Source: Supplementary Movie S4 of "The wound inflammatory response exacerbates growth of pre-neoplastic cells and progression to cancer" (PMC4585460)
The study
The authors use translucent zebrafish larvae carrying cells that express the oncogene Ras G12V, make laser wounds near these pre-neoplastic cells, and film how innate immune cells behave around the wound and the cells.

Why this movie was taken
It is the drug-treated condition in a set that also includes an unwounded Ras+ larva, a wounded sibling without Ras cells and a wounded untreated Ras+ larva. The larva is 5 days post-fertilisation. Green: RasG12V-eGFP pre-neoplastic mucus-secreting (goblet) cells. Red: LysC:dsRed neutrophils. It was bathed in 100 µM DPI, used to block wound-triggered hydrogen peroxide release, from before wounding (60 min in the legend, 45 min in the methods) and throughout imaging. The flank was laser-wounded just above the cloaca 90 min before imaging. The yellow circle outlines the wound; it is present in the first frame but not the last. Single panel, live confocal, 63x lens, 1 or 2 frames per min (which is not stated). No clock or scale bar.

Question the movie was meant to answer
With DPI present, how do neutrophils behave, in number and movement, relative to the wound and the nearby green cells?

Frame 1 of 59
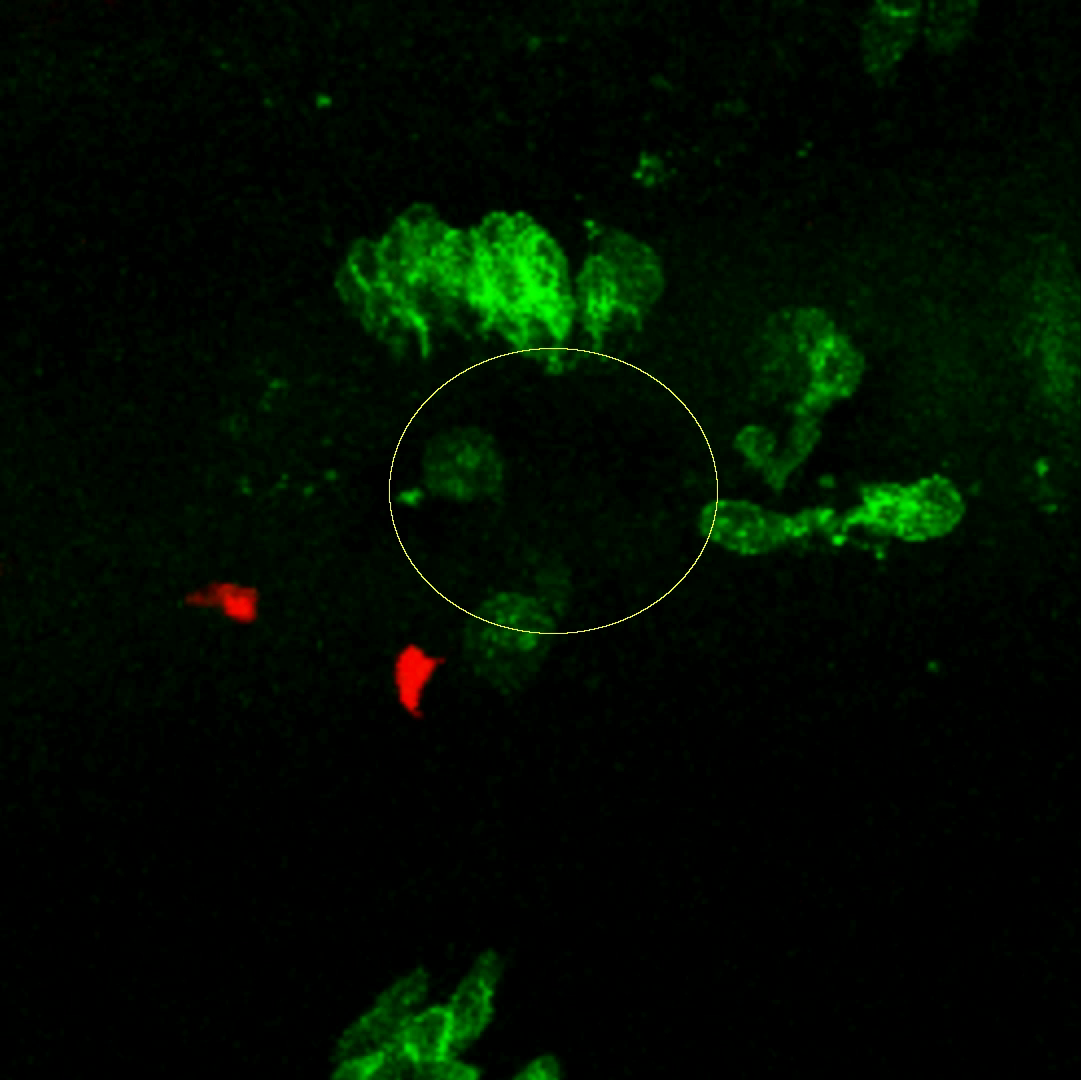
The larval flank skin here carries clusters of RasG12V-eGFP goblet cells beside a 90-minute-old laser wound. In zebrafish, wounded epithelium normally releases hydrogen peroxide made by the oxidase Duox, and this helps draw neutrophils in within minutes to hours. Pre-neoplastic Ras cells are known from other work to attract leukocytes through hydrogen peroxide too, so neutrophils near a wound may be diverted to them. DPI blocks flavin-dependent oxidases, so it should weaken both cues, although it could also affect the neutrophils' own NADPH oxidase. The movie tests what recruitment and movement remain.

At this moment recruitment looks sparse: only two LysC:dsRed neutrophils are in view, both outside the marked wound, and neither clearly touches a strongly labelled Ras cell. One lies close to the wound margin, near a dim Ras cell; the other sits farther out with a tapered extension. Their angular, uneven outlines suggest they can still polarise, but one frame cannot show direction or speed. Ras cells border the wound as a rounded cluster and as elongated, partly tethered shapes, while two dim, rounded ones lie inside it or across its edge, perhaps damaged or simply out of focus. Whether DPI caused the low neutrophil count can only be judged against the untreated wounded larva.

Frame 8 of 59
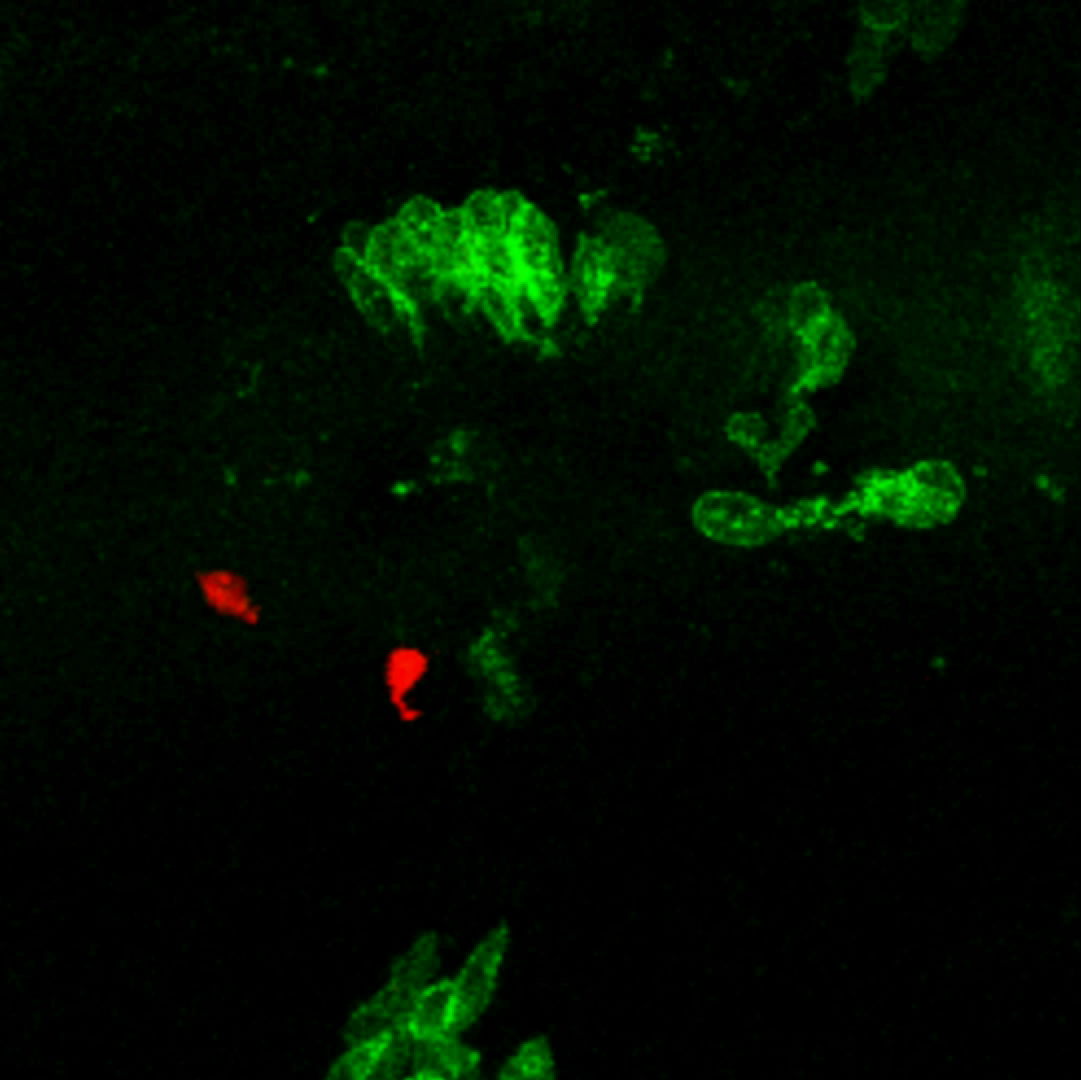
Both neutrophils stay active but go nowhere. Over seven frames (about 3.5 or 7 minutes) they remain the only two in view, remodelling in place outside the wound. The nearer one pushes an arm toward the dim Ras cell at the wound edge, then withdraws it and is left rounded with a thin hooked process on another side; the outer one gives up its outward-pointing extension and raises a small protrusion on its inner side, so its polarity flips without travel. Their actin machinery therefore still works under DPI, and what seems missing is sustained directional migration, as expected if the hydrogen peroxide cue is weak, though this interval alone cannot prove that.

The two dim Ras cells lose their rounded bodies abruptly, first the one at the wound edge, later the one inside the wound, leaving irregular, speckled eGFP remnants. The first gives way between frames 3 and 4, just as the neutrophil's arm is reaching toward it; a narrow gap remains, so a link is possible but not shown. The second collapses with no neutrophil nearby, so neutrophil attack is not required. Neighbouring Ras cells keep their shape, so delayed rupture after laser damage is now likelier than defocus, although sudden mucus discharge is possible.

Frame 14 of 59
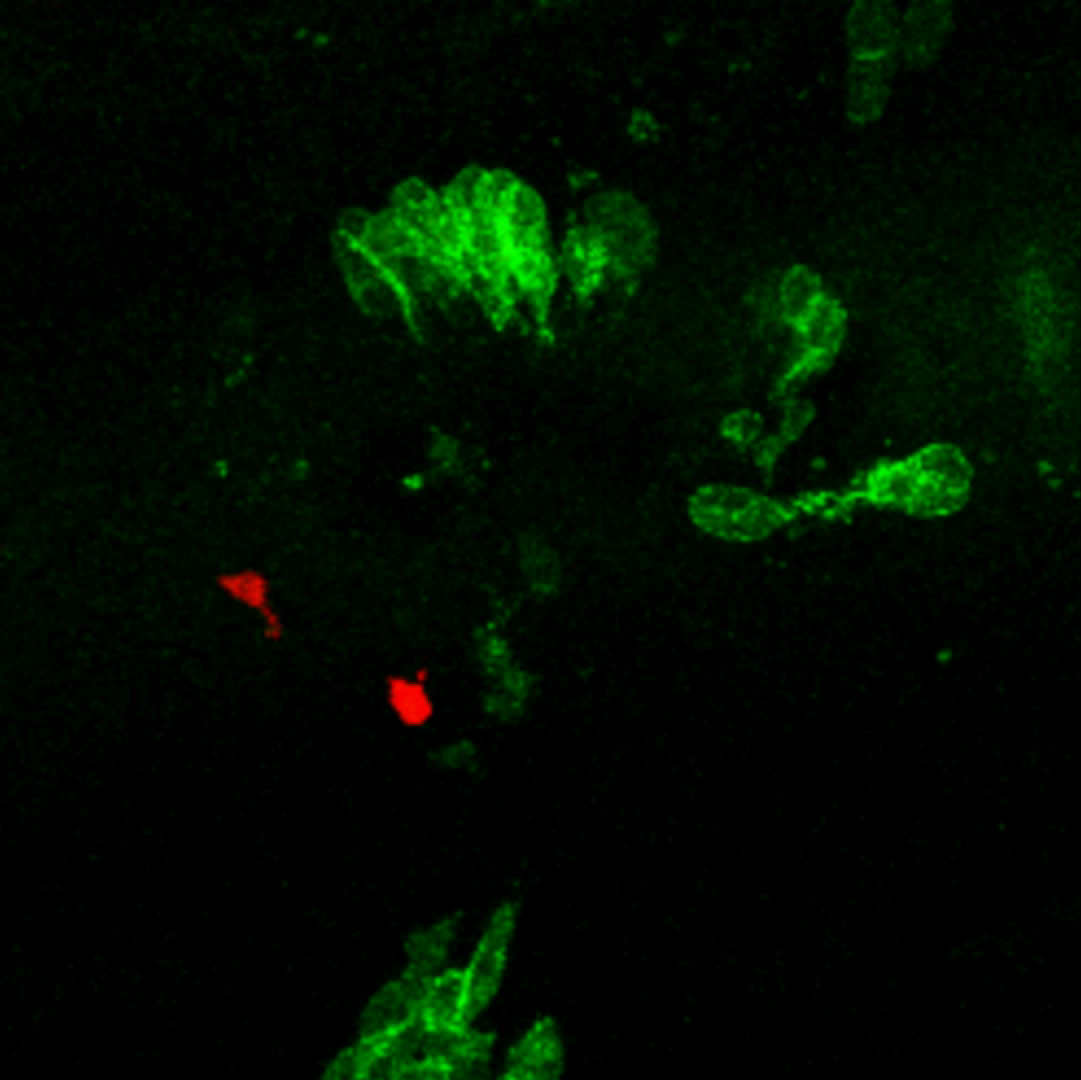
The two neutrophils now shift their bodies slightly as well as reshaping, but neither makes a sustained run into the wound, and no others arrive. The nearer one draws its body into the place its hooked process had occupied, about half a body length beyond tissue drift and away from the wound. As it does so, a thin arm lengthens on its wound-facing side, then shortens to a stub. This could be a failed probe or a tail drawn out and retracted as the body backs off. The outer cell creeps inward by about a third of a body length and extends a thin process on its inner side. Such brief, poorly coordinated polarity, with the two cells shifting in different directions relative to the wound, fits a weak or conflicting gradient, although DPI could also slow the cells directly.

Neighbouring Ras cells stay intact and uncontacted, and the collapsed cells' eGFP remnants persist without visible uptake. A faint eGFP patch appears beyond the nearer neutrophil, perhaps debris or a cell process coming into focus.

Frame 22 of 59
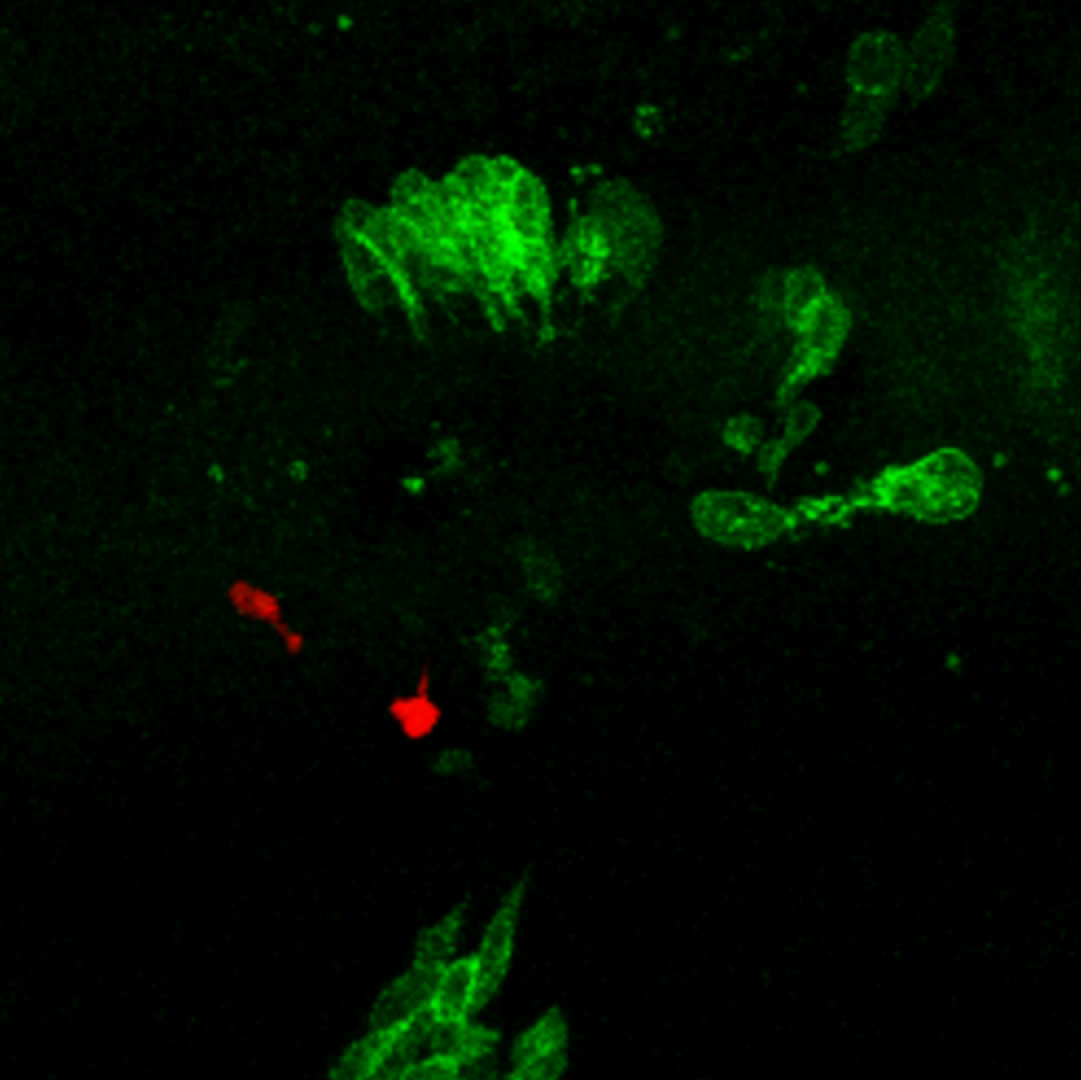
The two neutrophils remain active but still do not turn protrusion into travel. For comparison, in this set's untreated wounded Ras larva, neutrophils typically cover about one body length over a similar run of scans (about 4 or 8 minutes if both were scanned at the same rate). The nearer cell regrows its stub into a longer, wound-facing spike, mostly midway through the interval. The spike then thins, and the body does not follow. The tip advances slightly, so an active probe now looks somewhat likelier than a tail being drawn out, though tethering remains possible.

The outer cell elongates and creeps inward by a fraction of a body length behind a thin process with a swollen tip. This slow advance suggests some directional information may remain. Probably the residual cue is too weak to stabilise a leading front. DPI could also limit motility itself, which this movie cannot exclude, but in earlier work on Ras larvae the same dose cut recruitment while leaving leukocyte motility otherwise normal (PMC3001901).

No neutrophil joins them. The surviving Ras cells stay intact and untouched, and the collapsed cells' remnants persist, so neither neutrophil is visibly engaging Ras cells or clearing debris.

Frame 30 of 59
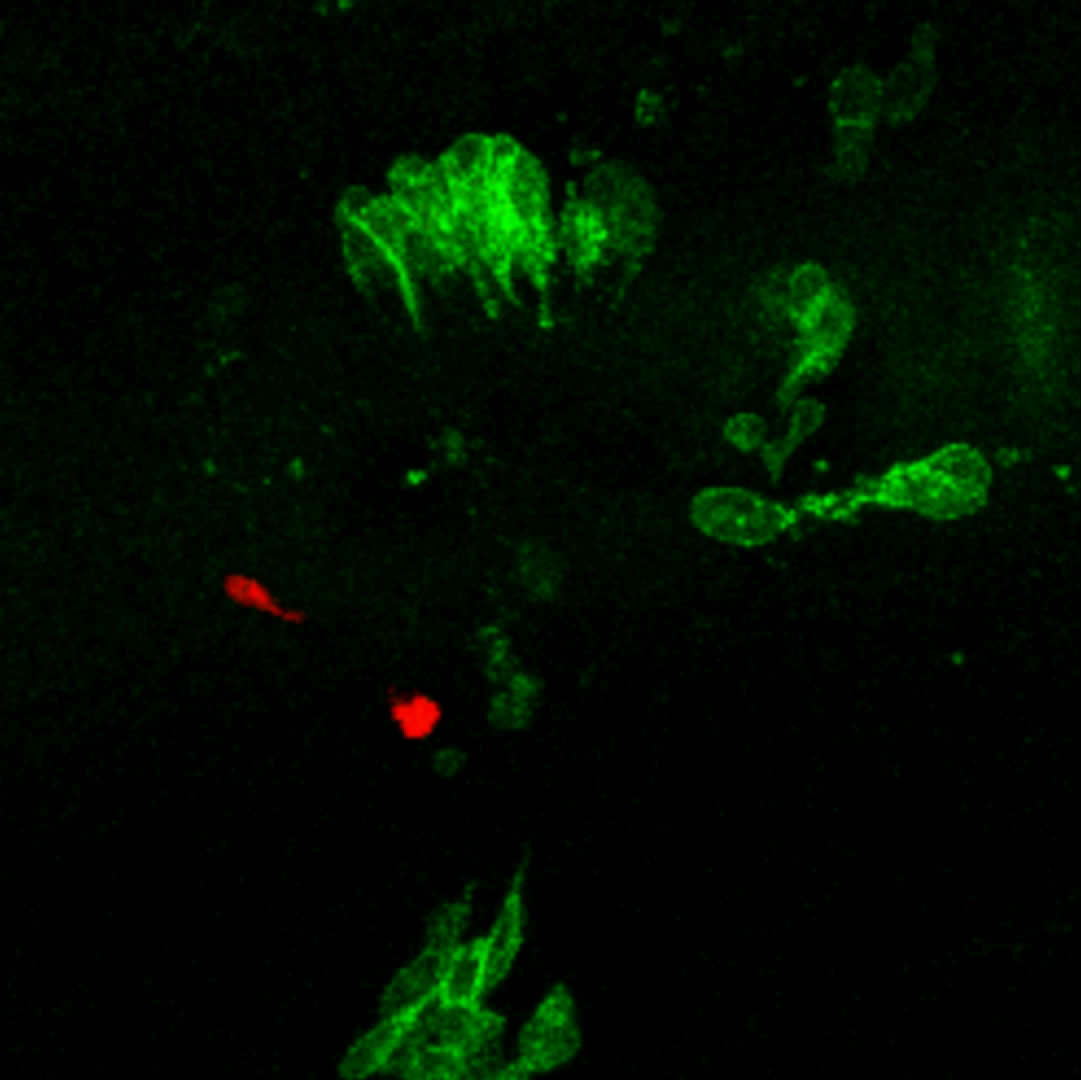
The two neutrophils still fail to convert protrusion into migration, and the slight inward progress has stalled. The nearer cell gives up its wound-facing spike early: the spike gives way to short, fine processes and then to a compact body with only a faint fringe on the side toward the other neutrophil. Its body has not moved, which favours an unstable probe over a tail left by a moving cell. Probably its protrusions collapse before adhesion and contractility can pull the body forward.

The outer cell loses the swollen tip of its process, which becomes a tapered tail swung more toward the wound, while the body shifts slightly away, by no more than the tissue drift. The earlier idea that this process led an advance is therefore weaker; it could be a trailing uropod.

No neutrophil arrives, and both stay separate from the intact Ras cells and the uncleared remnants. Weak guidance and direct inhibition of motility by DPI both remain possible.

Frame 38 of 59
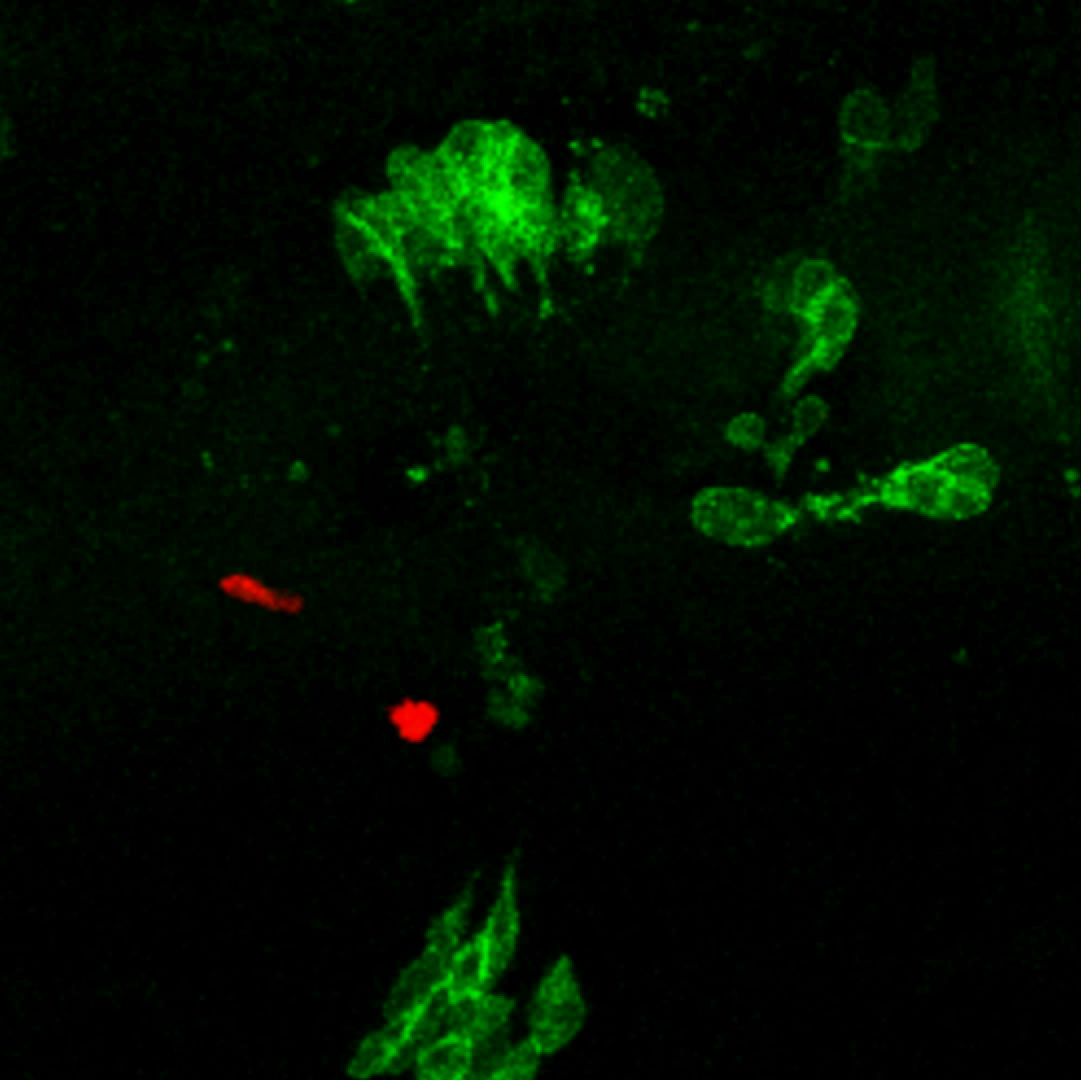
The two neutrophils keep rebuilding their shape without travelling, now over another 4 or 8 minutes. The nearer cell raises a short, blunt lobe on the side toward the other neutrophil, reshapes it, then draws it in and ends compact with a few stubs, its body still in place. It has not regrown its long wound-facing spike, so its protrusions now look less biased toward the wound. Actin turnover evidently continues, but no front lasts long enough to pull the cell along.

The outer cell fills its tapered tail late in the interval and becomes an almost even rod, while its two ends barely move. Cytoplasm has probably flowed into the wound-facing process. This weakens the trailing-uropod reading without yet showing an advance, because the cell no longer has a clear front and rear.

No neutrophil arrives, and the Ras cells and remnants stay uncontacted. Persistent shape change argues against complete motor paralysis, but not against partial inhibition by DPI.

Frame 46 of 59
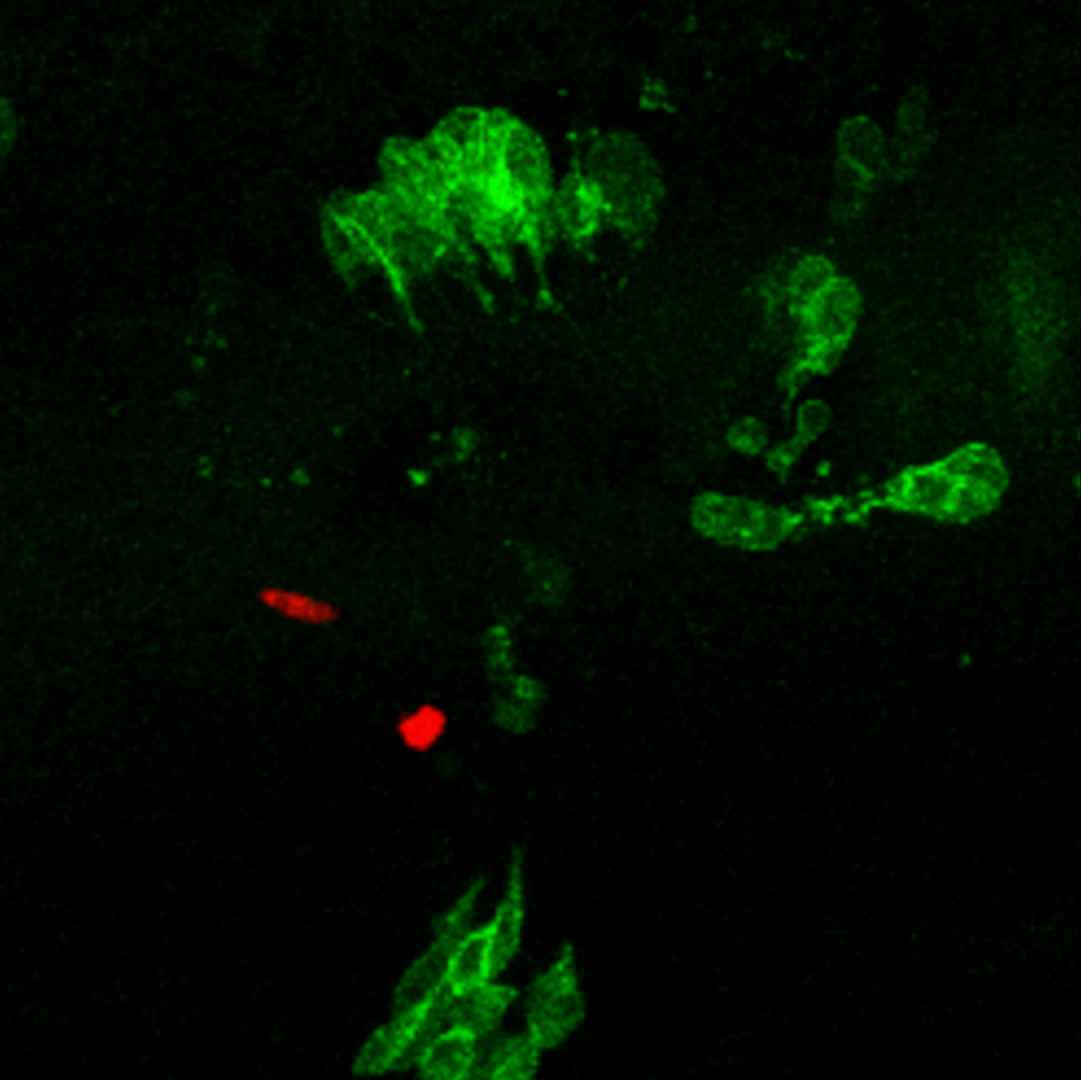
The outer neutrophil now translocates instead of only changing shape. It glides steadily along its long axis for about half a body length, further than the tissue drift. Its rear keeps pace with its front, and it ends as a shorter spindle. Coupling between protrusion and rear retraction is therefore intact, and the wound-side process is unlikely to have been a trailing uropod: that end now leads.

The path is oblique, lying between the wound and the other neutrophil, and it brings the cell closer to both by similar amounts. It may be following a residual wound cue, a signal from the other neutrophil or the tissue's geometry, or simply patrolling; the direction alone cannot choose between them. Half a body length in about 4 or 8 minutes is still slow beside the untreated wounded larva of this set, so partial inhibition by DPI remains possible.

The nearer neutrophil absorbs its stubs, becoming smoother and compact, with almost no displacement beyond drift. The two cells are now about equally far from the wound. No other neutrophil arrives, and the Ras cells and remnants remain uncontacted.

